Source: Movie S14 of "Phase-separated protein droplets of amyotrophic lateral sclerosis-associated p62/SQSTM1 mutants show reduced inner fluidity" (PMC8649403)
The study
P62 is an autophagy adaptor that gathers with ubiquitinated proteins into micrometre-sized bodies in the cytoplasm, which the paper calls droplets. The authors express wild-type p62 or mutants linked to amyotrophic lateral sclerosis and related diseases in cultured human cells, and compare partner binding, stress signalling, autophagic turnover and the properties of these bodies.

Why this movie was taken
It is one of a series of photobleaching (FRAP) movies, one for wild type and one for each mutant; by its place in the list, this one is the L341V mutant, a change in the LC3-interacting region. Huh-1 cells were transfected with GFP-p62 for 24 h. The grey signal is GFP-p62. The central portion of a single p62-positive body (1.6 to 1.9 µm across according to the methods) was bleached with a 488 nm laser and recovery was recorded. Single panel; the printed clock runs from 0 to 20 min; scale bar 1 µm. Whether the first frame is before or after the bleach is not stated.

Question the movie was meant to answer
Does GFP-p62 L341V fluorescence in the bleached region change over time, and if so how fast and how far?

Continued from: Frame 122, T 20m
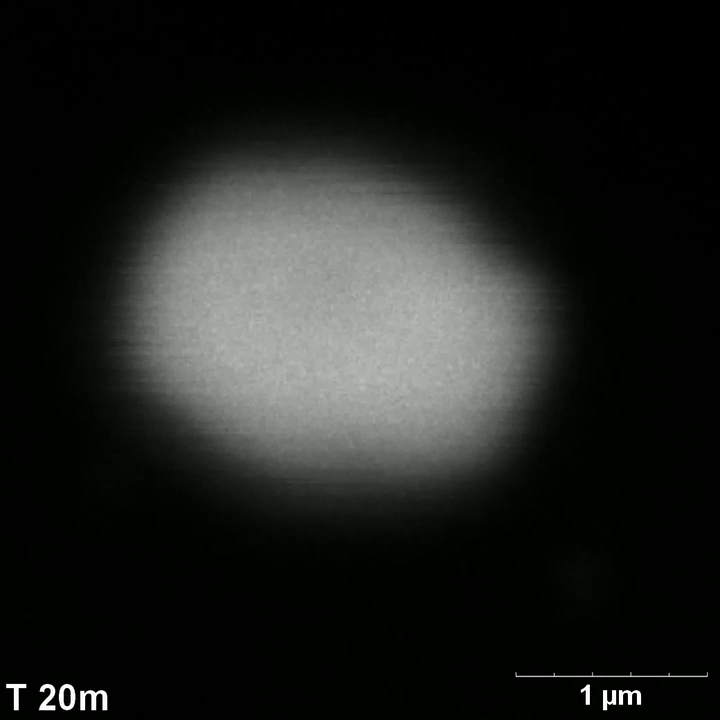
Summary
P62 condenses with ubiquitinated proteins because, in other work, its PB1 domain builds filaments and its UBA domain binds ubiquitin chains. L341V lies outside both domains, and this mutant formed a dense, filled body about 2 µm across (0 min). Bleaching just after that frame left a nearly black core about 0.6 µm wide inside a bright ring. p62 then refilled the core, quickly within the first minutes and more slowly afterwards. The core was a blurred dip, about half as bright as the brightest part, at 2 min; by 9 min it had almost merged with its surroundings, and from about 12 min the body stayed near a plateau until 20 min, apart from a very faint dip near the end. The pace fits diffusion of roughly 0.0002 µm²/s, and contacts that break and re-form would probably explain such slow mixing. Not all the evening-out need be mixing: the two sides fell further apart between 4 and 5 min and levelled abruptly between 11 and 12 min, both times as the outline changed. Several faint spots came and went. One approached from about 1 to 0.5 µm between 13 and 16 min; the one seen from 17 min lies on the opposite side and is probably another body.

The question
Yes, the bleached region recovers, and the movie answers this clearly. The core climbs from about 13% of its starting brightness just after the bleach to about 41% at 2 min and 59% at 6 min, then levels off near 73 to 76%. Half of the recovery takes about 3 min. How far it recovers is answered only partly. The interior becomes nearly even, so most visible p62 is mobile. The body lost about 30% of its signal at the bleach, which explains part of the shortfall; focus or an immobile fraction could also contribute. In the wild-type movie, a hole of similar width made half its recovery in about 1.3 min and reached about 92% of its start. This L341V body is therefore slower and recovers less, but that is one body each, and the wild-type body lost somewhat less signal at the bleach. The slower mixing agrees with a later account of this work reporting reduced inner fluidity in all the mutants (PMC11864674).

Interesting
First, the body, including its brighter side, gains brightness between 5 and 11 min. Until about 7 min its area shrinks while the total signal stays constant, so the same p62 is merely more concentrated in the plane. Afterwards the total rises, from about 78% to 89% of its start by 20 min, so p62 may enter from above, below or the cytoplasm. My confidence is low because focus may have changed. Bleaching whole bodies and half bodies, with z-stacks, would separate these sources.

Second, the body cycles between rounder and tilted oval outlines and ends elongated, about 2.2 by 1.6 µm. A liquid droplet left alone should round up, so this could mean a gel-like body rotating, or squeezing by cytoplasm or cytoskeleton. I am fairly sure of the change but not of its cause; the wild-type body changes outline too, so it is not special to L341V. Fast 3D imaging, with and without cytoskeletal drugs, would test it.

Third, a central dip 3 to 5% deep, opening toward the bleached side, persists from 17 to 20 min and has no match in the wild-type body. It could mark a slowly exchanging fraction held by ubiquitin or PB1 contacts, or unfinished mixing. I am fairly sure it is there but not why, because it appeared as the visible section changed. Repeating the measurement in more bodies, with z-stacks and with PB1 and UBA mutants that still form bodies, would test it.

